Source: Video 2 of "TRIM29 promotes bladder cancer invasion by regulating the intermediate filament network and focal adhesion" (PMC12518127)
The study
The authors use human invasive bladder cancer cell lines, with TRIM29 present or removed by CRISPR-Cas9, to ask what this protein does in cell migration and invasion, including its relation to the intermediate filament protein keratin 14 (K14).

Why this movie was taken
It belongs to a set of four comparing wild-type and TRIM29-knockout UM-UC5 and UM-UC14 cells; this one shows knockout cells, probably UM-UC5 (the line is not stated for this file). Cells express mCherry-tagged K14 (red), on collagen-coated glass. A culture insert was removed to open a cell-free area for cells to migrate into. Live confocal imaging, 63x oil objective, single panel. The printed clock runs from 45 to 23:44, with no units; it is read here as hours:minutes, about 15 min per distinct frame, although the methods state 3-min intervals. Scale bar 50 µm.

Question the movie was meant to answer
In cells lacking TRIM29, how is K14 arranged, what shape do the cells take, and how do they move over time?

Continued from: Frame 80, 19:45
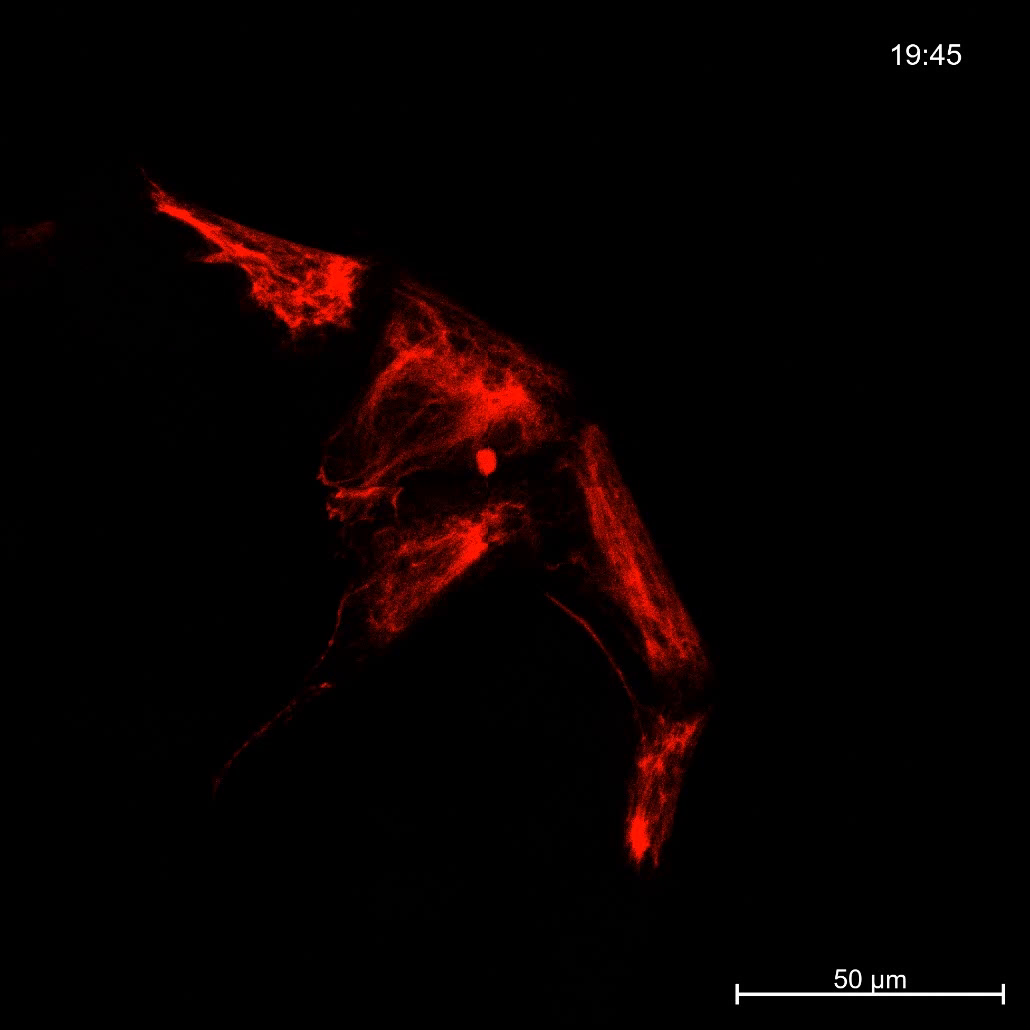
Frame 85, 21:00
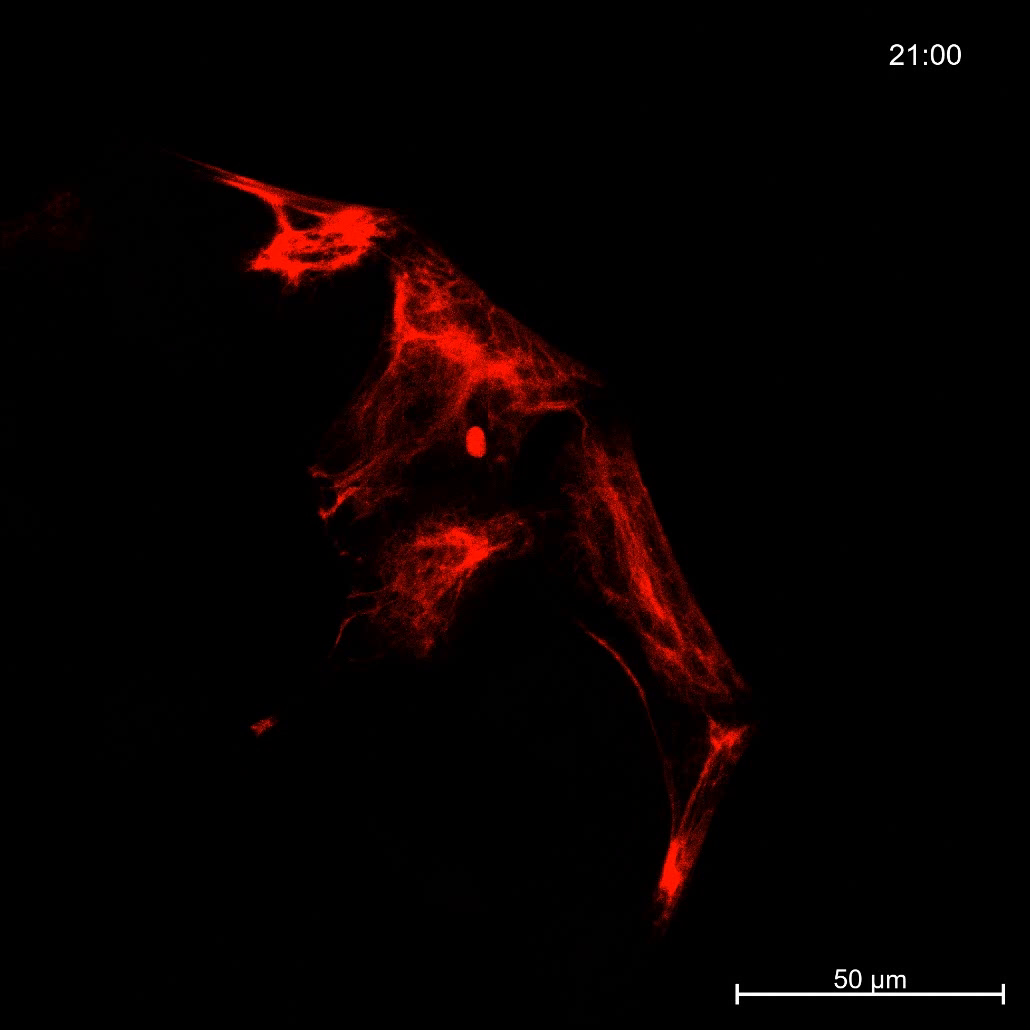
The first follower's long-held rear finally yields. Its K14 tail thins and breaks up by 20:30, then the tail end moves about 15 µm toward the body by 21:00, leaving a compact K14 fragment separated from the network by a dark gap of about 20 µm. Because that fragment still advances, an unlabelled actin-containing process probably drags it; a severed, recoiling tail is possible. The K14 front hardly advances and its bundles loosen into mesh, consistent with relaxed tension.

The left-flank daughter carries its inner network about 10 µm toward open substrate. Its mesh splits around a dark gap by 20:45, then compacts into a dense loop as the outer tail draws in. The leader spreads K14 about 10 µm forward toward it, builds a cable along the facing margin, and keeps its rear fixed.

The other daughter broadens and shifts outward about 7 µm. The second follower follows and lengthens, its mesh collapsing into two K14 cables meeting at a dense rear focus, probably tensed along its margins.

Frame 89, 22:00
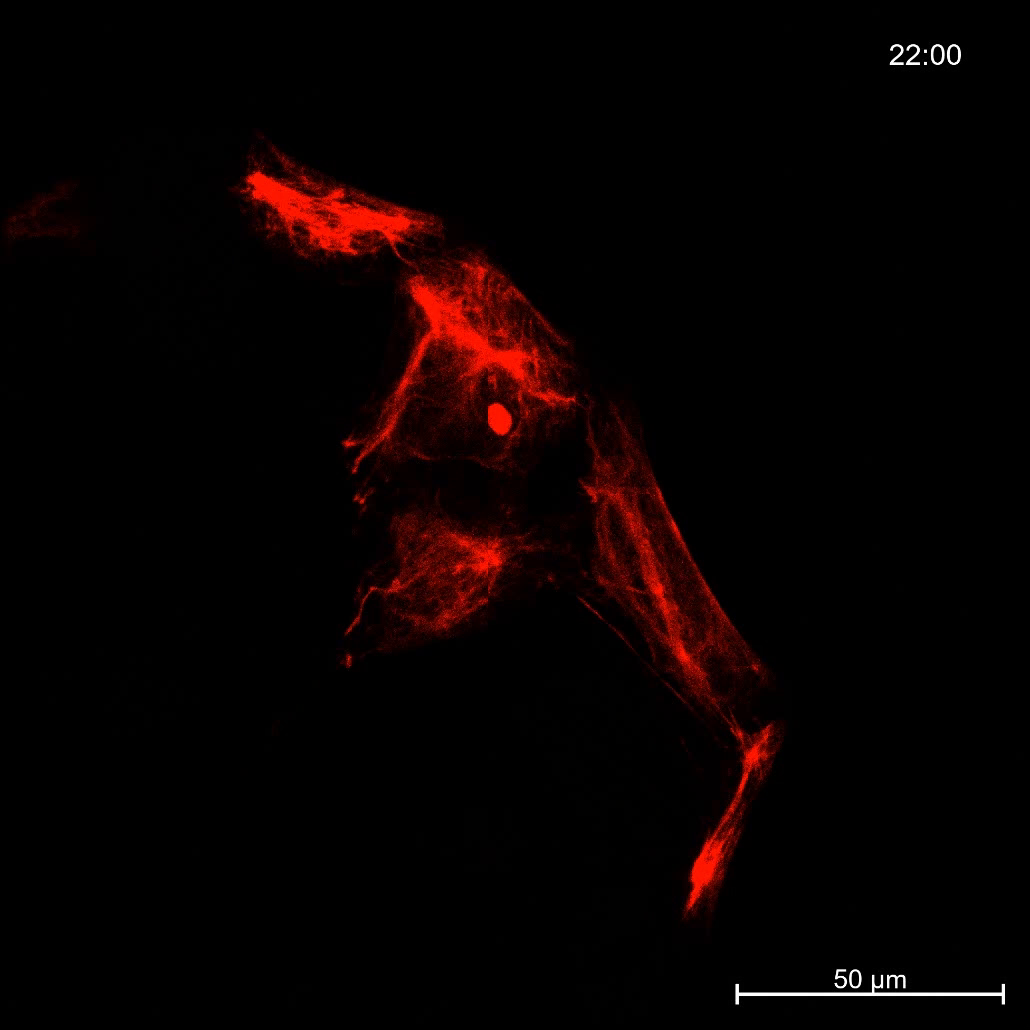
The left-flank daughter's outer anchorage probably lets go, and the cell re-polarises. Its thin K14 tail disappears between 21:00 and 21:14, and the filaments gather into a dense bar. The bar's outer end then swings about 17 µm toward open substrate, and by 22:00 a faint fan of filaments lies ahead of it. Probably actomyosin contraction compacts K14 and a new lamella then draws it forward.

The leader also frees its rear. Its K14 ends move up 8–10 µm as loose mesh condenses into one flank cable, and its intact compact body advances about 6 µm. A thin K14 strand spans toward the left-flank daughter, perhaps a contact.

The second follower's curved inner strand kinks by 21:29, loses its lower segment, then straightens toward the front focus, while its far end shifts only about 4 µm. Tension has probably transferred between attachment points. The whole cell moves about 6 µm outward.

The first follower's K14 fragment advances only about 3 µm by 21:45 and has nearly vanished by 22:00. Filament loss or a shift out of focus could explain the fading, so it does not show whether the process that carried it is still there.

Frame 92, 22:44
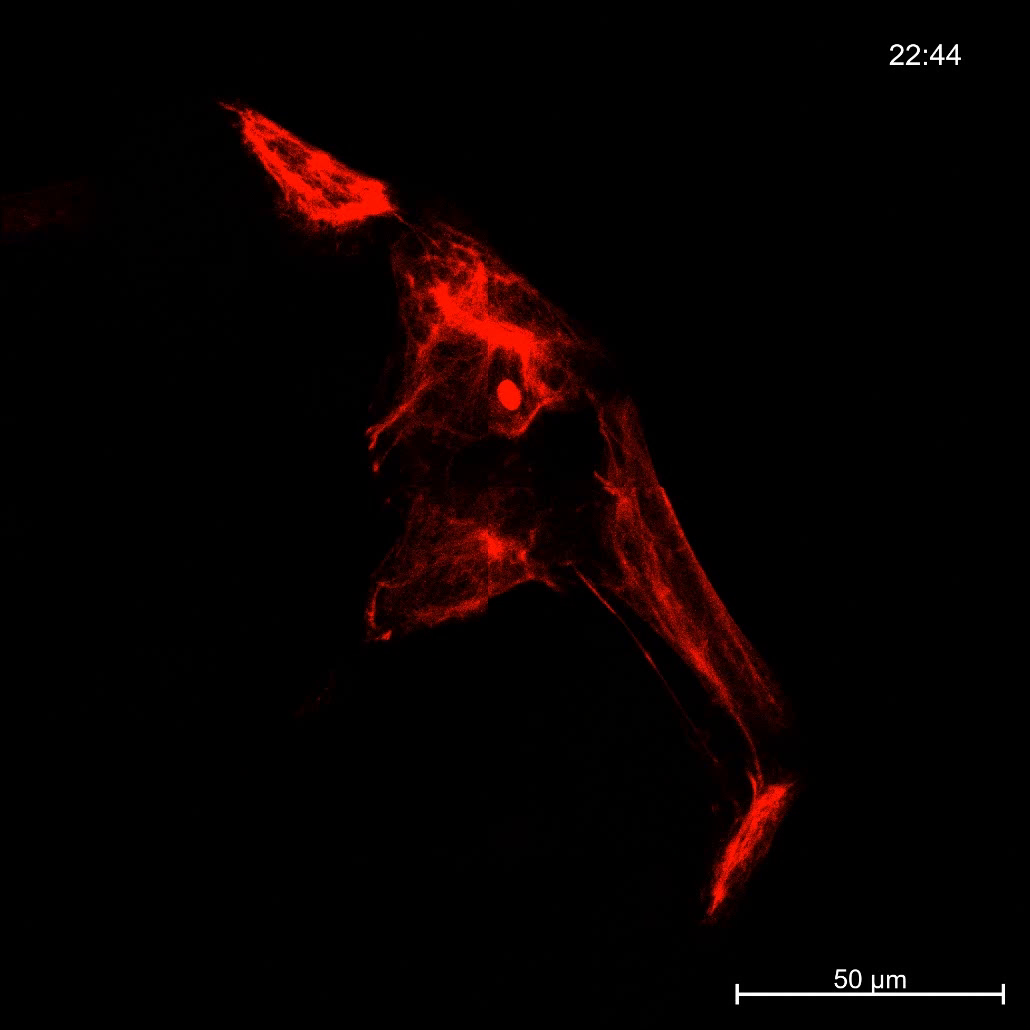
The left-flank daughter completes its re-polarisation, and K14 again follows a new front. Its outer K14 end advances about 12 µm and fills the former fan with mesh, while its faint inner tip retracts about 10 µm, as expected if rear contraction follows lamellar extension. A thin strand still joins it to the leader despite this movement, favouring a stretched contact over chance overlap.

The leader moves its dense K14 and rear forward together, about 5 µm each. Its flank cable loosens into branches, and a K14 rim gathers behind the intact compact body as the margin facing the other daughter draws in.

The other daughter stretches its K14 rear about 9 µm toward the second follower. That follower's near end withdraws about 12 µm, and its two foci become one bundle of parallel filaments, perhaps yielding at contact or contracting. The first follower pulls its rear in about 8 µm and builds a concave marginal cable. Its K14 fragment, nearly invisible at 22:00, is faintly back, longer and about 9 µm nearer the body, which favours dragging by an intact process over abandonment.

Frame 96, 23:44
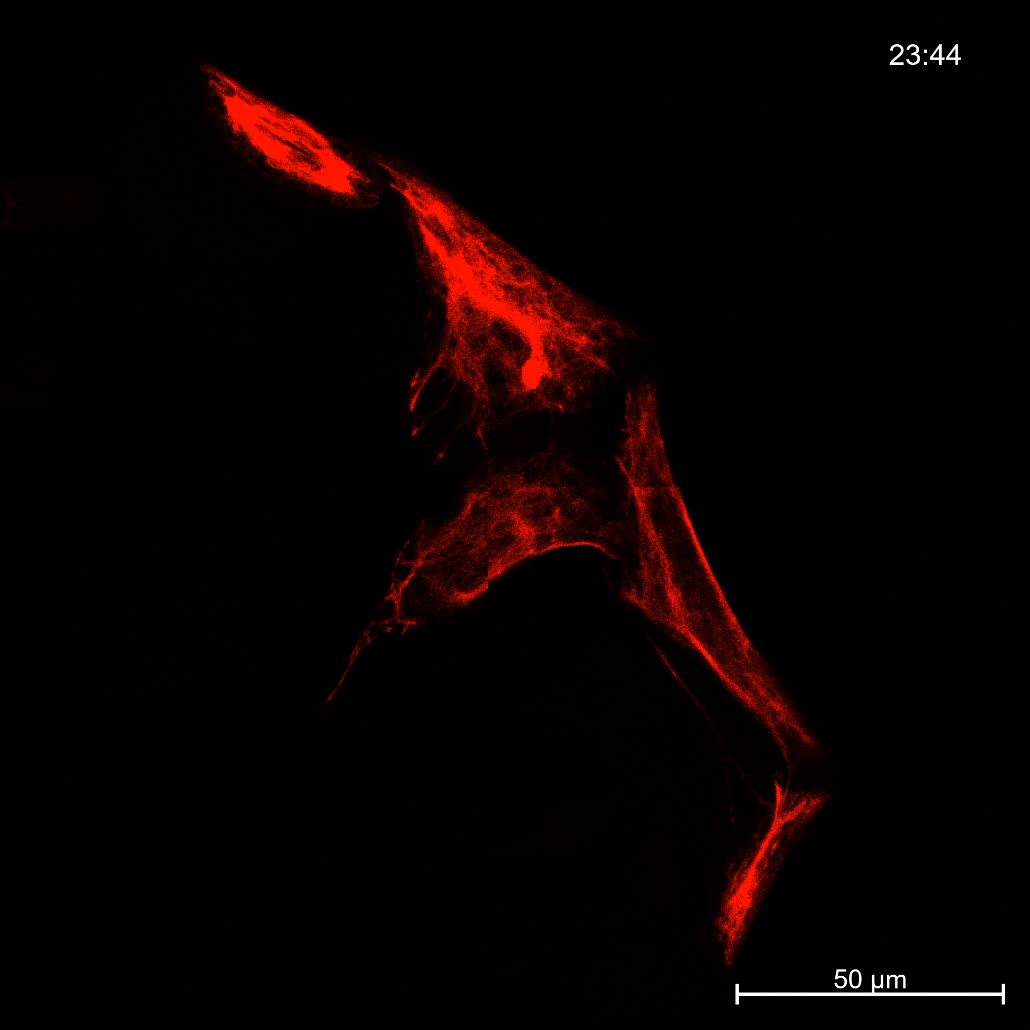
The leader now pulls itself together and follows the left-flank daughter. Its branched K14 condenses into one long cable reaching that daughter's end, as if tension had lined the filaments up along the new axis. Its rear moves up about 9 µm and frays into several beaded strands, probably retraction fibres on small remaining adhesions. The compact body travels about 6 µm and ends touching the cable, so merging cannot be excluded. The daughter moves about 8 µm onward as its mesh tightens into a spindle; the linking strand is no longer distinct by 23:30.

The first follower's K14 front gains about 10 µm above a deepening concave marginal cable. K14 refills its tail as a continuous strand by 23:44, confirming an intact process rather than a severed fragment. The other daughter and second follower shift outward, the latter forking at their contact.

Over the movie, K14 assembles, bundles and repolarises without TRIM29, while cells advance intermittently, loosely linked, with rears often lagging. Whether that is abnormal requires the wild type.

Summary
Invasive bladder cancer cells without TRIM29 crawl onto open collagen while continually rebuilding their keratin. Actin, unlabelled here, probably extends the front and actomyosin contraction probably gathers the filaments; in keratinocytes, keratin flow lags behind actin flow [PMC7067805]. Keratin 14 (K14) switches between mesh, arcs and cables as each cell turns or lengthens. A spread cell about 60 µm long rounded up by 45, the last step within about 15 minutes, and divided; by 02:45 both daughters had respread with fibrous K14. A neighbour pushed between them and led until the left-flank daughter overtook it by about 09:30, while two followers entered behind. Progress was intermittent. The first follower's K14 filled a faint frontal fan at 12:45–12:59, but its tail lagged, especially at 16:15–19:45, before drawing in around 21:00. Sideways movement dominated at 13:59–16:15. The left-flank daughter's outer end recoiled at 17:59–18:14, then the cell re-polarised by 22:44. At 23:44 the leader's K14 lined up behind that daughter, the cells lay close together, and most of the open area in view remained empty.

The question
This movie answers it partly. Without TRIM29, K14 still forms filament networks, bundles and marginal cables (10:29, 13:59, 23:44). The cells change between spindles, fans, crescents and tailed wedges within about an hour. They move directionally but slow down: the leader's compact body travels about 155 µm net from 01:29, at about 14 µm/h until 06:44 and roughly 4–7 µm/h afterwards, if the clock reads hours:minutes, with turning and delayed rear release. Video 1, perhaps the matched wild type although its file states no genotype, shows broader cells in a more continuous group, with K14 in cages and marginal rims; its lower front advances roughly 100 µm in the same time. That contrast is suggestive only. The movie cannot show whether anything here results from TRIM29 loss, because few cells are visible, the line is uncertain, and tagged K14 may be overexpressed. Actin, adhesions and true cell margins are unlabelled, and stitching seams distort some edges.

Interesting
A compact K14 body about 5 µm across travels with the leader, touching its cable at 23:44. It could be an overexpression aggregate or a keratin store. Its persistence is fairly certain, despite spells masked by dense keratin; its nature is not. Photobleaching recovery, keratin 5 and p62 staining, and endogenously tagged K14 in both genotypes would test this.

Concave K14 cables form along margins between apparent anchor points (17:45, 23:44). They may share tension with actomyosin arcs. The pattern is clear, the load-bearing role speculative. Laser cutting, actin and paxillin imaging, and mild myosin inhibition would test it, with wild-type controls for delayed rear release.

The cells remain close and end nearly end to end, sometimes joined by fine K14 strands (13:59, 22:44). Desmosomal contacts might coordinate their turning; I am moderately sure of the association, but overlap could mimic strands. Desmoplakin imaging with membrane labels, then desmoplakin depletion, would show whether contacts hold the group together.

